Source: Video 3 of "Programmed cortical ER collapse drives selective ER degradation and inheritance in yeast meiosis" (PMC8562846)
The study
The authors film living diploid Saccharomyces cerevisiae (SK1 strain) in sporulation medium, following the ER and chromatin through meiosis and spore formation, and test which genes and meiotic steps affect how the ER is arranged.

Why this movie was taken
It is a test with meiotic progression disturbed. The cells are cdc20-mn: the CDC20 promoter is replaced by the mitosis-specific CLB2 promoter, so Cdc20, an activator of the anaphase-promoting complex, is not made in meiosis. This is used to block meiotic chromosome segregation. GFP-HDEL (green) marks the ER lumen; Htb1-mCherry (magenta) marks histone, so chromatin. Single panel, wide-field epifluorescence, deconvolved; the matching figure is a maximum projection of the three central z slices, probably also true here. One image every 15 min for 10 h 45 min; clock in hr:min; scale bar 2 µm. Several cells are in view; the paper does not say in the caption which one is the cell of interest.

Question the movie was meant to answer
How are the ER and the chromatin arranged over time in cells whose meiotic chromosome segregation is blocked, and does the ER's arrangement change?

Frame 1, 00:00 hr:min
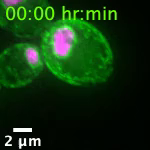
These are diploid budding yeast starved into meiosis, and in each visible cell the ER is one connected membrane system with two main domains: the nuclear envelope, and the cortical ER, which protein tethers hold against the plasma membrane. Yeast nuclei divide without dismantling their envelope, so in a normal meiosis this ER must be shared among four nuclei that become spores. Chromosome segregation normally depends on APC/C-Cdc20, which destroys securin and so frees separase to cleave cohesin. Without Cdc20, cells are expected to stall at metaphase I. The experiment asks whether ER rearrangement needs that step or can follow the meiotic programme without it.

For now, the ER has its ordinary peripheral arrangement. In the large cell, GFP-HDEL lines most of the cortex, rings the nucleus and marks a few patches or strands between. Htb1-mCherry forms one undivided mass, with a histone-poor zone on one side that is probably the nucleolus. The smaller neighbour also has a single nucleus, a cortical rim and dimmer ER. Both cells are thus before any segregation, probably in prophase I or earlier, though histone alone cannot distinguish these stages or show whether a spindle has formed.

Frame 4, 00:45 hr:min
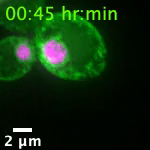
The large cell is still before chromosome segregation, but its nucleus is mobile and easily deformed. Over 45 minutes it moves along the side of the cell facing its smaller neighbour, passing from elongated through broad and angular outlines to nearly round. Htb1-mCherry stays in one mass, and GFP-HDEL still surrounds it. Known prophase I movements could explain this: Ndj1, Mps3 and Csm4 link telomeres through the nuclear envelope to actin cables, which drag and distort the nucleus. Images 15 minutes apart cannot show those fast pulls, and cell rotation or pressure from the large smooth compartment beside the nucleus, probably the vacuole, could also reposition it.

The ER remains mostly peripheral, but the cortical layer has become coarser: the long, fairly even rim is now broken into thicker patches and short strands, especially at the end away from the nucleus. This may be local remodelling, though a shift in the optical section could contribute; the ER has not left the cortex as a whole. The neighbour also keeps one chromatin mass and its cortical rim.

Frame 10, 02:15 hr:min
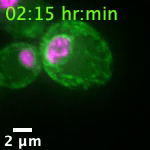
The large cell is probably still in prophase I: its nucleus is pulled about vigorously while its chromosomes remain in one undivided mass. Between 01:15 and 01:30 the nucleus is drawn out to about 4 µm and tapers at both ends, one reaching toward the cortex that faces the smaller neighbour and the other into the cell interior, then it is rounded again, about 3 µm across, by 01:45. GFP-HDEL follows its outline, so the nuclear envelope deforms and recovers. In budding yeast, actin-driven telomere movement is known to deform the whole nuclear envelope in mid-prophase [PMC8656277], and a brief, reversible taper suits that better than steady vacuolar pressure, though it does not exclude pressure or rotation.

By 02:15 Htb1-mCherry is lumpier, with thick bright tracts around a histone-poor centre. Chromosomes may be compacting into the thick threads of pachytene, but focus or the nucleolus could contribute.

The cortical ER now includes more long strands, some running just inside the rim, most clearly on the side away from the nucleus. The rim is patchiest around 01:30 and more even again by 02:15, so cortical ER probably rearranges back and forth at this stage, with cortical contact still widespread. The smaller neighbour keeps a compact nucleus and a thin, dim rim, so it may not be progressing in step.

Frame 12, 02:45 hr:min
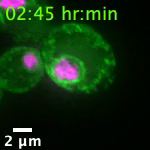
The large cell still has an intact, undivided nucleus that is being pulled about, and probably remains in prophase I. At 02:30 the nucleus, having moved along the cortex, is drawn into a teardrop with its tip toward the smaller neighbour, and Htb1-mCherry shows thick, separate tracts. This second brief point strengthens the case for telomere-led pulling. By 02:45 the nucleus is rounder, and the chromatin has gathered into a denser mass that leaves a histone-poor crescent under the envelope on the vacuole side. The whole chromosome set may have swung to one side as the pull relaxed, exposing the nucleolus or empty nucleoplasm; compaction at the end of pachytene would look similar, but one frame cannot show a lasting change of stage.

The cortical ER now forms short, thick clumps with gaps between them, where it had longer strands at 02:15. ER tubules or sheets are probably coalescing into bundles, some perhaps seen end-on, while still held at the cortex. The rim is about as patchy as it was between 00:45 and 02:00, so this could be another local fluctuation rather than a step toward lasting bundles. Either way it happens before any chromosome segregation. The neighbour shows no comparable change.

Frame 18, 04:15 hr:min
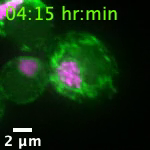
The large cell is probably still in prophase I, with its chromosomes in pachytene-like threads, and its ER is gathering into thick bundles before any segregation. Htb1-mCherry stays in one mass but resolves into separate tracts, clearest at 04:15. The nucleus goes from round at 03:00 to a pointed spindle shape at 03:45, squarish at 04:00 and slanted and angular at 04:15. Such repeated reshaping fits continued telomere-led pulling, though cell rotation may add to it.

The ER changes little until about 03:45, then faster: by 04:15 GFP-HDEL lies in brighter, longer cables, densest near the nucleus, with sparse stretches of cortex between them. Cortical ER is probably coalescing laterally, perhaps with some tethers released; focus may exaggerate the gaps, and many bundles remain peripheral.

The neighbour keeps its thin rim and single nucleus, whose Htb1-mCherry is dimmer and more spread out, without comparable bundling.

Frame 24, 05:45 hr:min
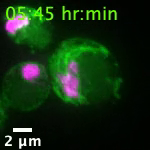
The large cell is drawing its ER into long cables while its chromosomes stay undivided, so this rearrangement does not appear to need chromosome segregation. The change is uneven: the thick bundles give way to finer, hazier GFP-HDEL by 05:00, then by 05:30 long strands sweep around the vacuole. At 05:45 they run together on the nuclear side, leaving much of the vacuole-side cortex sparse except for a few patches. Lateral coalescence with partial loss of tethers could explain this; focus or rotation may contribute. It is not wholesale detachment.

The separate Htb1-mCherry tracts merge into a wedge by 05:30, perhaps as pachytene ends. The two unequal, joined lobes at 05:45 more likely reflect nuclear deformation than anaphase, since a similarly drawn-out mass at 05:15 had shortened again.

The smaller neighbour keeps its thin rim, though its Htb1-mCherry brightens. The third cell shrinks abruptly around 04:45 and fills with diffuse GFP, possibly through vacuole collapse or death.

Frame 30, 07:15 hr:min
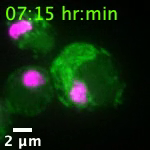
The large cell keeps its chromosomes together and compacts them while its ER concentrates into one dense territory. At 06:00 the Htb1-mCherry mass is drawn into a curved, narrow-waisted form over 5 µm long, shortens, becomes a shorter rod once more at 06:45, and ends as a compact oval at 07:00 and 07:15, covering little more than half the area it had at 06:00. Repeated recovery into one mass supports deformation rather than anaphase. The compaction fits chromosomes condensing after pachytene and approaching or reaching the expected metaphase I block, though without a spindle marker that stage is a guess.

GFP-HDEL still resolves as separate long cables until about 06:30. From 06:45 they merge into a broad, closely packed meshwork between cortex and vacuole, beside the nucleus, while much of the opposite cortex holds only patches. Tether loss and lateral coalescence could draw ER there, although the vacuole also confines most cytoplasm to this crescent. The remaining patches and peripheral strands argue against complete cortical detachment. So strong ER reorganisation continues without segregation.

Neither neighbour shows comparable ER remodelling, but the smaller one's Htb1-mCherry area has grown to about 3.7 µm², from about 2.3 µm² at the start, and brightened. Its nucleus may be enlarging as it enters meiosis later than the large cell, though a change of focus could contribute.

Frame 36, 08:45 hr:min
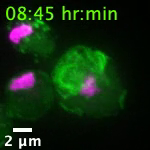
The large cell is now pulling its ER inward as well as bundling it, still with no sign of chromosome segregation. At 07:45 GFP-HDEL still fills the crescent beside the vacuole, with one thick cable brightening near the nucleus. By 08:00 the meshwork is spreading over the vacuole, whose smooth visible area falls by nearly half in 15 minutes, and by 08:45 the ER is a rounded mass with curved, thick cables and a dense fold at its edge. A smooth, ER-poor territory now lies on the side where the nucleus had been, so the vacuole has probably shifted as ER and nucleus moved the other way. A patch on the far cortex holds its place relative to the cell throughout, which argues against rotation of the whole cell, while patches elsewhere on that cortex are gone by 08:45. Local tether release is therefore a likely contribution, and detachment is extensive but incomplete.

The nucleus moves about 2 µm from near the cortex toward the cell centre, mainly between 08:00 and 08:30. At 08:30 its Htb1-mCherry is squeezed into a narrow wedge with a faint tail reaching back toward its former place, then at 08:45 is broader but dimmer and irregular. It stays in one mass; the wedge and tail fit a nucleus deformed as it is displaced, and partial defocus could explain the dimming.

The smaller neighbour's nucleus repeatedly changes shape, suggesting prophase-like movement without comparable ER bundling. The third cell's chromatin barely changes, consistent with an inactive or dead cell.

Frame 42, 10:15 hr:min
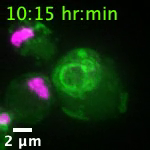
The large cell loses its compact chromatin signal as its ER contracts into a rounded body. Htb1-mCherry is only a faint remnant at 09:00 and from 09:15 just a haze, so the dimming at 08:45 was probably the start of this loss. The neighbours stay bright, arguing against bleaching. The haze is confined to the ER body, where it more than doubles over its level at 08:00, while the smooth vacuole-side region gains none. Histone therefore probably remains inside the ER body, either released from a ruptured nucleus or as an intact chromatin mass now out of focus. It has not spread through the whole cell, and no separated chromatin masses appear.

The ER rounds up by 09:15 into a smooth-edged body about 5.3 by 4.8 µm, then resolves by 10:00 into a large ring, about 2.5 µm across, beside smaller loops. The ring is close to the size of the earlier nucleus and has more histone haze inside it than around it at 09:45, so it could be a distorted nuclear envelope; by 10:15 that difference has almost gone. ER wrapped around another compartment is also possible, since the thick cable at 08:45 already curved around a round space beside the chromatin. ER withdrawal is thus nearly complete without visible segregation, though two strands persist at the cortex away from the ER body. Whether this is programmed late-meiotic collapse or a failing cell is unclear.

The smaller neighbour's nucleus moves toward the large cell, passing through a pointed shape at 09:00, which suggests continued prophase-like pulling; its ER remains thin and unbundled.

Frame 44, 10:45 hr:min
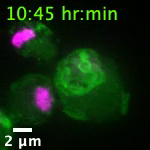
The large cell is still rearranging its collapsed ER, but without clearing the last ER from the far cortex. GFP-HDEL forms a nearly continuous large ring at 10:30, then by 10:45 the ring gives way to uneven folds and patches, while the small loop beside it persists. At 10:30 histone haze is no stronger inside the ring than around it, so ER sheets folded around another compartment fit somewhat better than a stable nuclear envelope, though the ring's nucleus-like size leaves that open and a focal shift could also break it. The two cortical strands remain, probably still tethered.

Htb1-mCherry becomes concentrated again at 10:45 in a faint, irregular patch by the small loop, still within or at the edge of the ER body, although the average haze barely changes. Some histone has therefore survived. It may be chromatin moving back toward focus or gathering again; either weakens the idea that all of it was degraded, and no divided masses appear.

The smaller neighbour's nucleus broadens, then slides along the side facing the large cell, without comparable ER collapse.

Overall, ER bundling and extensive withdrawal occur without visible chromosome segregation. The bundling and the first inward pull began while the chromatin was one clear mass, but the final rounding coincides with loss of that signal, so a failing cell cannot be excluded there.

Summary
Budding yeast has a continuous ER, made of the nuclear envelope plus a cortical layer tethered to the plasma membrane, and normal meiosis must share it among four nuclei. Here Cdc20 is absent, so cohesin cleavage and segregation should be blocked. At 00:00 the large cell's ER lines the cortex and surrounds an undivided nucleus. Until about 04:15 the nucleus repeatedly deforms and shows thread-like chromatin, consistent with prophase I telomere pulling. Meanwhile the cortical ER becomes patchy, with fluctuations, then gathers into cables, which are prominent by 05:45. By 07:15 it forms a dense meshwork beside the vacuole, and the chromatin is compact but single. From 08:00 the ER spreads over the vacuole and pulls inward, and by 08:45 much of the cortex is bare. Gradual lateral coalescence followed by tether release could explain these two phases, with a shift of the vacuole contributing to the second. After 08:45 the compact Htb1-mCherry signal fades to a haze confined to the ER, which becomes a rounded body of rings and folds, with two strands left at the cortex. Neither neighbour shows this sequence.

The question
Yes, the ER's arrangement changes greatly without visible segregation: from a fairly even rim (00:00) to cables (05:45), a dense meshwork (07:15) and extensive cortical withdrawal (08:45), all with one chromatin mass. That part is clear for one cell. The drawn-out chromatin at 05:45 to 06:00 returns to a single compact mass, so it is probably nuclear deformation. The same two phases appear in the wild-type cell of the study's Video 1: cables form around the time of the first division, and ER leaves the cortex at about the second, roughly an hour later. The blocked cell takes about three hours from cables to withdrawal, but one cell of each cannot show that the block slows it.

The movie answers the question only partly overall. After 09:00 the chromatin is too faint to follow, so the rounded ER at 10:45 could be programmed late-meiotic collapse or a failing cell. Without a spindle or stage marker, the block is not shown directly.

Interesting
1. Two cortical ER strands persist to the end while the rest withdraws. The one on the far cortex can be followed in nearly the same place from about 06:00, which also argues against rotation of the cell. A vehicle-treated control cell in Video 20 likewise keeps a cortical strand for hours after its divisions, so this may be a normal remnant rather than a result of the block. They may be strongly tethered or cut off from the main network. Photobleaching the central ER would test continuity, and labelled tethers such as Tcb or Ist2 would show whether they are retained there.

2. The large cell loses its chromatin mass between 08:45 and 09:15 while its neighbours stay bright. The histone haze then more than doubles within the ER body but not in the smooth vacuole-side region, and a faint patch returns at 10:45. This fits chromatin out of focus or histone released locally from the nucleus. Vacuolar lysis, which degrades leftover material at the end of normal meiosis [PMC6711709], is less supported, because some histone survives and the vacuole-side GFP haze hardly changes. Full z-stacks with vacuole and nucleoplasm markers would distinguish these.

3. The final ER body is sharply rounded, about 5 µm across, and contains a small loop and a larger ring close to the earlier nucleus in size. It might be enclosed by prospore membrane despite failed segregation; this is a weak guess, since vacuole pressure could also shape it. A prospore membrane marker, and deleting NDT80, would test this.

